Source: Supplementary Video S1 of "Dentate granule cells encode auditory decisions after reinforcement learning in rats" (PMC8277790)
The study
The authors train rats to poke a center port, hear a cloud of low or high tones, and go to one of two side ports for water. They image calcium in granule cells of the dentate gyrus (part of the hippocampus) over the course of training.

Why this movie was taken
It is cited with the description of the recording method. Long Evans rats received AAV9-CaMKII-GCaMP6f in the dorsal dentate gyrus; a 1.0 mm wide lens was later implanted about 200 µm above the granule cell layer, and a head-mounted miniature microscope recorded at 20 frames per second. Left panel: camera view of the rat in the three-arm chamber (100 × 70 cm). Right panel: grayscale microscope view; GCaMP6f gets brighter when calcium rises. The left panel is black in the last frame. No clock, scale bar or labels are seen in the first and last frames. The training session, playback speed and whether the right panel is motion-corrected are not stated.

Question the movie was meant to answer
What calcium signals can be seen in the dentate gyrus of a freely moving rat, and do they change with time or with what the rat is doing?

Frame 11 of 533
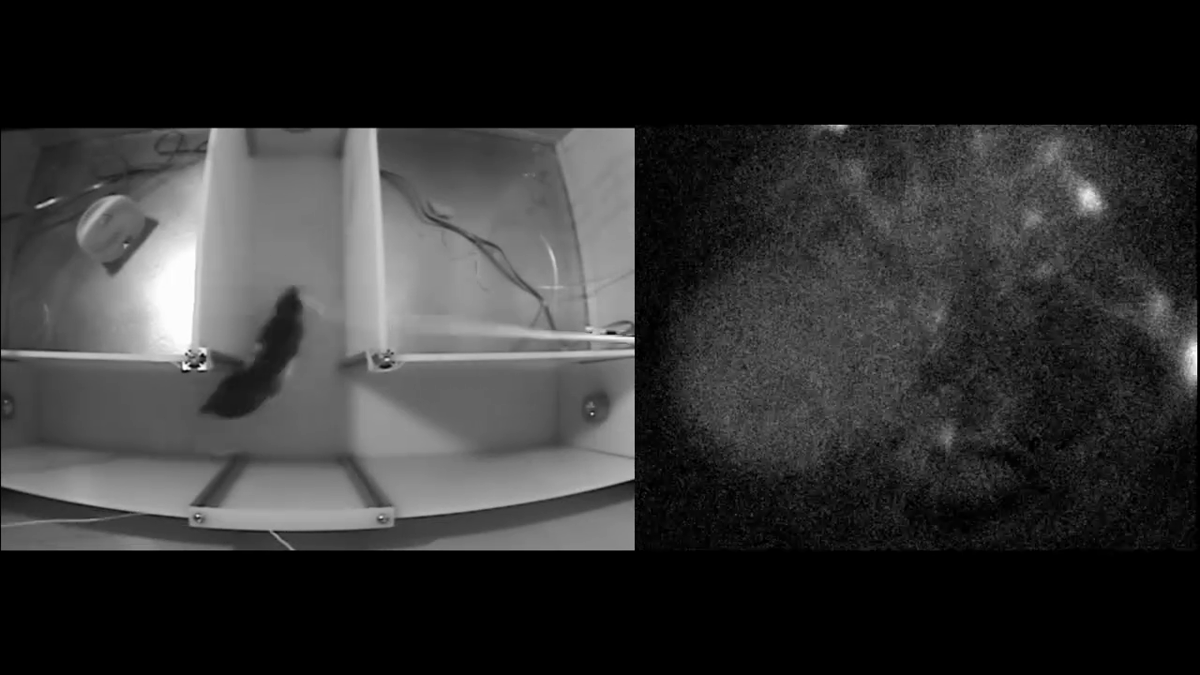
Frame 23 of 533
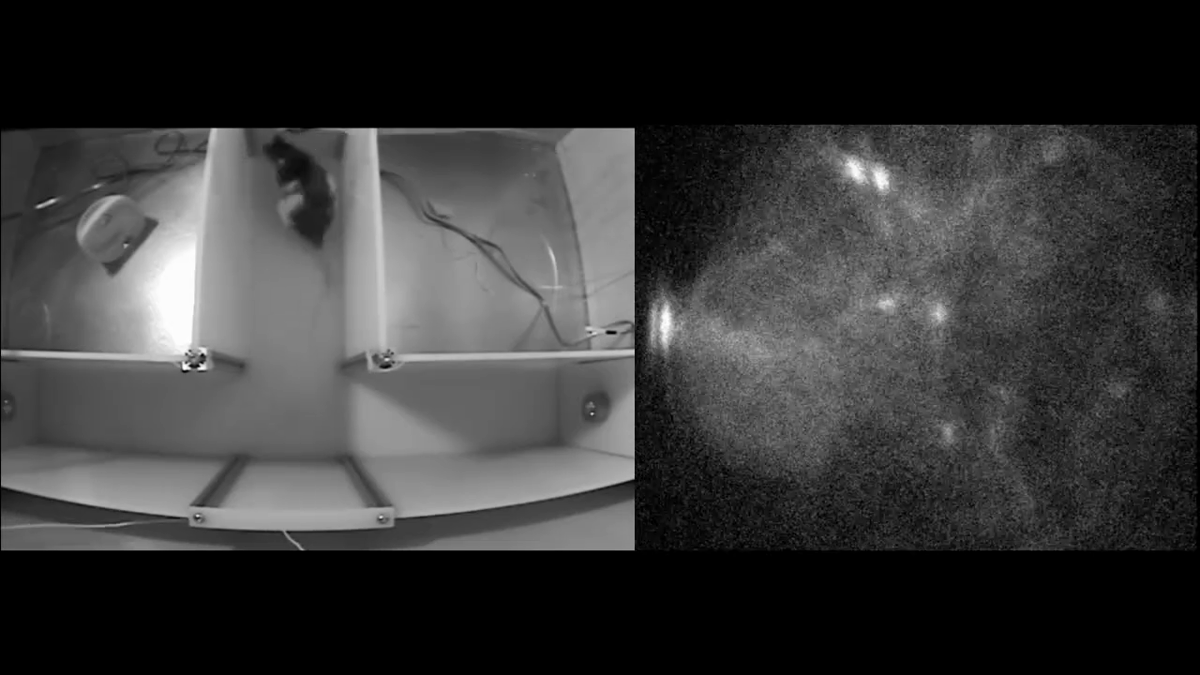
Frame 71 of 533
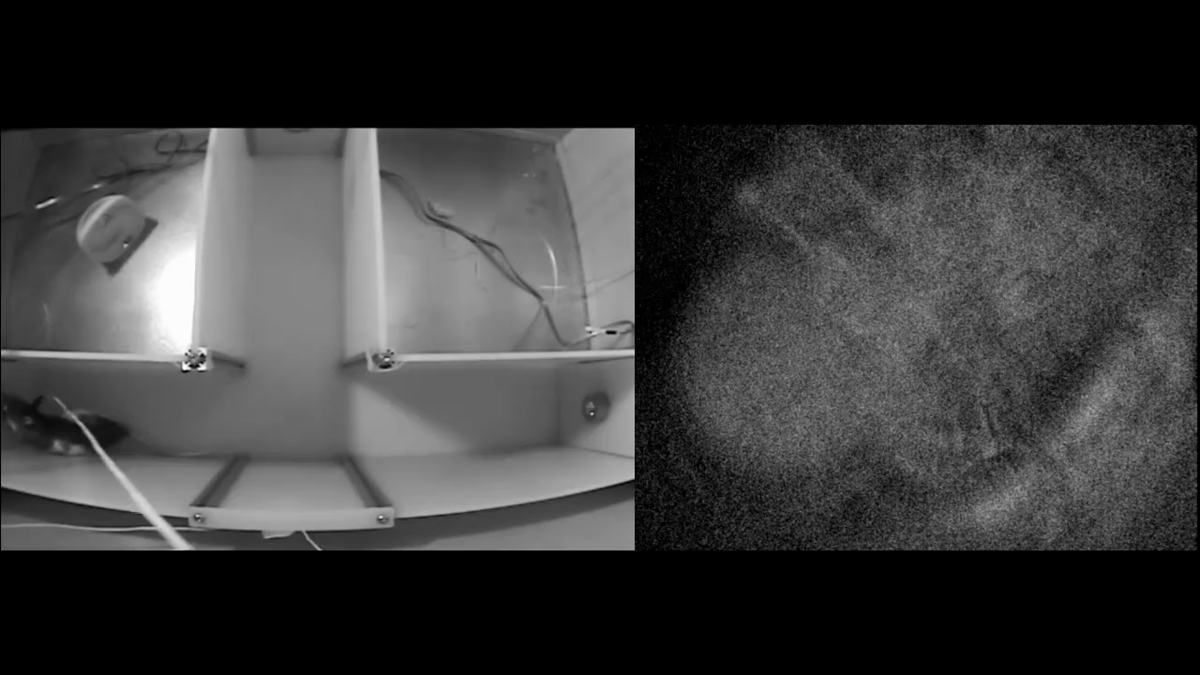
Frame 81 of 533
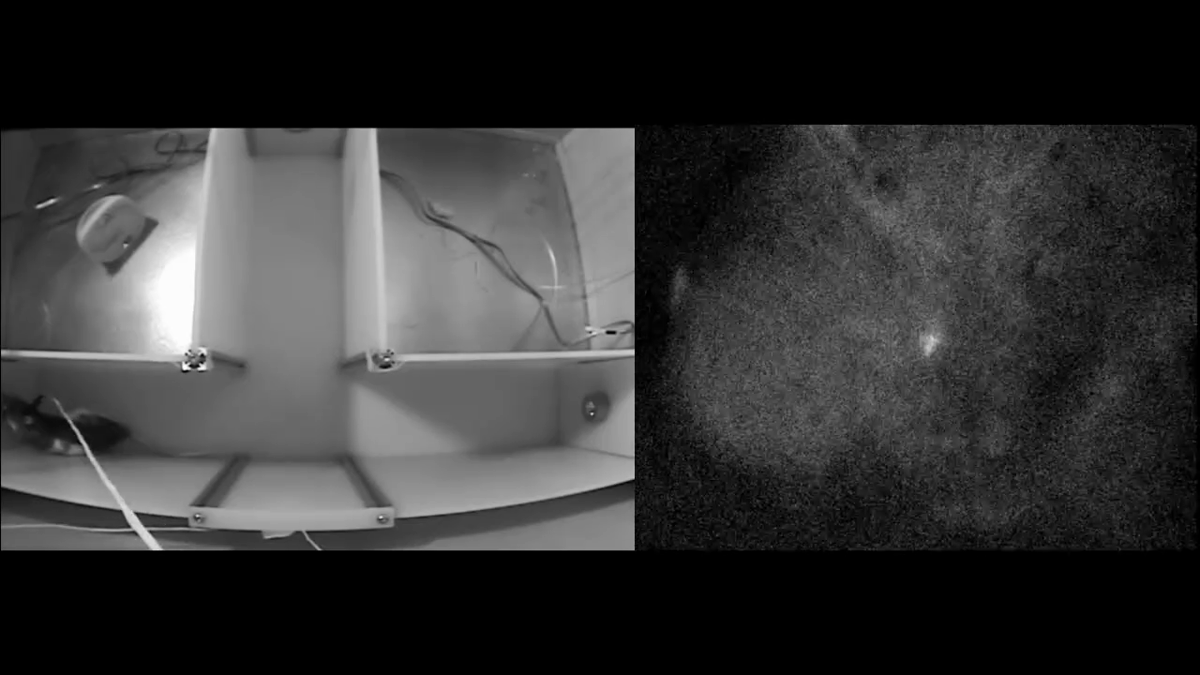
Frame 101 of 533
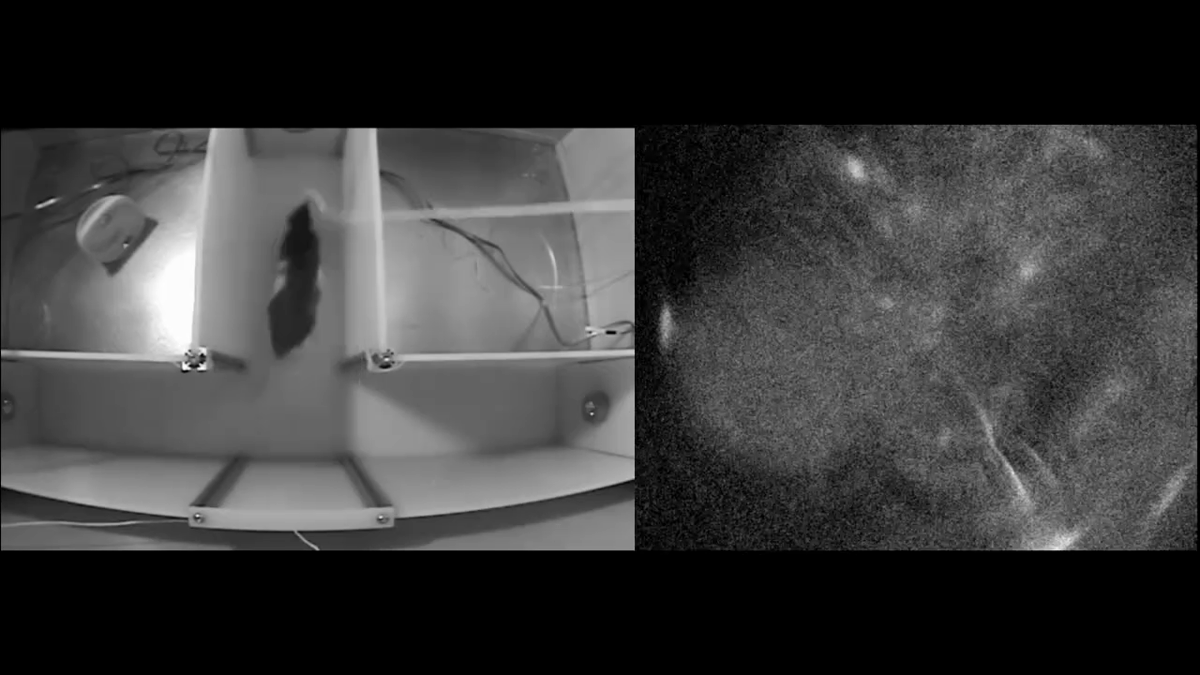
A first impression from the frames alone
Gaps between sequence passes match gaps between trips in rank order, with the sequence running about 11% shorter, so each pass slips about 10 frames earlier per trip. Seen in frames: the notes put the edge cell's bursts at 10, 87, 161, 239, 289, 364, 452 and 488. They imply central-port arrivals at 17, 104, 187 and 277. By comparing body position with earlier runs I estimate the next arrivals near 331, 416 and 514, each with an error of a few frames. Burst gaps are 77, 74, 78, 50, 75, 88. Trip gaps are 87, 83, 90, about 54, about 85, about 98. All six pairs fall in the same rank order, with ratios of about 0.87 to 0.93. The lead of burst over arrival grows 7, 17, 26, 38, about 42, 52, 62, and then an extra pass appears at 488. The 50-frame gap had already ended before the unusually short side-arm stop that shortened the matching trip. Inference: the sequence may be neither free-running nor locked to an event. It could be an oscillation scaled to trial length that precesses, or activity tied to motivational state that anticipates the next trip. This revises the summary's 'loose' link. There are only six pairs, the pairing was chosen afterwards, and three arrivals are estimated.

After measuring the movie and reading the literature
Brain sequence "drift" is two panels playing out of step
In this one movie the dentate cells seem to fire earlier before each of seven trips, most likely because the brain panel plays about 12% faster than the rat panel; with the clocks matched, most signals repeat at the same stage of each trip.

The decisive test, raw camera and microscope timestamps, cannot be run here, so the cause below is inferred.

The first reader saw something real. A cell at the right edge of the dentate field flashes eight times, and the gaps between flashes follow the gaps between the rat's runs up the central arm, each about 11% shorter. Tracking confirms it: six of six pairs keep rank order, and no other order of trip gaps fits as well.

The proposed explanation, a sequence that precesses or anticipates the next trip, does not hold. The lead grows with elapsed frames, not by a fixed step per trip. One ratio, 0.887, places all seven bursts within about a frame, and it is the same early and late. That is how two films played at different speeds behave.

The edge cell is not needed to see it. Of 49 other bright regions, 42 repeat best across trips at a clock scale of 0.87 to 0.91, and only two near 1.0; 47 do better at 0.89 than as displayed. Some regions may belong to the same cell. The whole image agrees: similarity at the same place and heading is 0.42 at 0.89, 0.05 as displayed and at most 0.24 in 60 shuffles.

Choice gives a biological check. Passes four and five continue differently from the other six, and trips four and five are the only rightward ones. Seventeen of 49 regions separate this pair completely, more than for any of the other 20 pairs. Yet on screen the first right-type pattern plays while the rat still sits at the left port, before it has gone for a randomly chosen sound.

Some measurements do not help. Image jitter prefers 0.88 but loses significance when active pixels are masked. Seven of 49 regions prefer other scales. A centre region shifts lag on later trips, and patterns before the burst do not sort by the arm just left. The extra eighth burst maps beyond the end of the rat clip, to a trip that would be unusually short. There are only two right trips.

With clocks matched, the edge cell fires as the rat enters the central arm on seven of seven trips, and later activity depends on side. The paper already reports such trial-spanning, choice-specific sequences (Fig 4a,b, Supplementary Fig 4). It does not mention the mismatch; its legend says only 4x speed. Since recordings were hardware-triggered, I infer the fault lies in movie assembly, not in the analysis. This video should not be read frame by frame across panels: by the last trip the displayed error is about 62 frames.

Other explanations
Precessing oscillation scaled to trip length (about 1%): for, the gap match. Against, one constant ratio across long, short, left and right trips, shared by 42 of 49 other regions, and it would have to foretell a random cue.
Motivational anticipation of the next trip (about 1%): for, rat CA1 startbox activity can predict a known goal (PMC9636941). Against, here the lead reaches 62 frames, most of a trip, and right-type activity comes before the random cue.
Free-running sequence unrelated to trips (<1%): against, 1 of 720 gap orders, failed shifted pairings, shuffles.
Selection of bursts (<1% as the whole account): for, two edge-ROI peaks were left out; against, the result holds with the edge cell excluded.
Which panel was altered is not distinguished by these tests; repeated rat frames occur only when it is still.

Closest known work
Nearest: PMC8277790 (source, opened): same task and cells; reports choice-specific dentate sequences locked to the trial. The lead growth is not reported, and I explain it as a movie fault; what is left as new is only the warning that this video's panels drift apart.
PMC9371651 (opened at passages): mouse dentate populations decode current and future T-maze arm; differs: forced alternation, so the future arm is knowable; no slippage across trips.
PMC9636941 (opened at passages): rat CA1 startbox activity predicts the goal; differs: CA1, learned goal, TTL-synchronised video.
Not opened, search results only: PMC10027052, PMC6836444, PMC5507494. Searches found nothing on this movie's desynchronisation.

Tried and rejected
Gradient jitter estimate: mask covered 99.6% of pixels and the values saturated; its output (best 0.95, r -0.24 to -0.07 near 0.89) was discarded as invalid. First repeat timed out; the working version is suggestive only. Whole-frame brightness gave inconsistent scales (0.82 to 0.90) at large offsets and was not used as a clock. An ROI script stopped on a region with no peaks and was redone. Shifted pairings and permuted gaps fail. No repeated frames in the calcium panel.

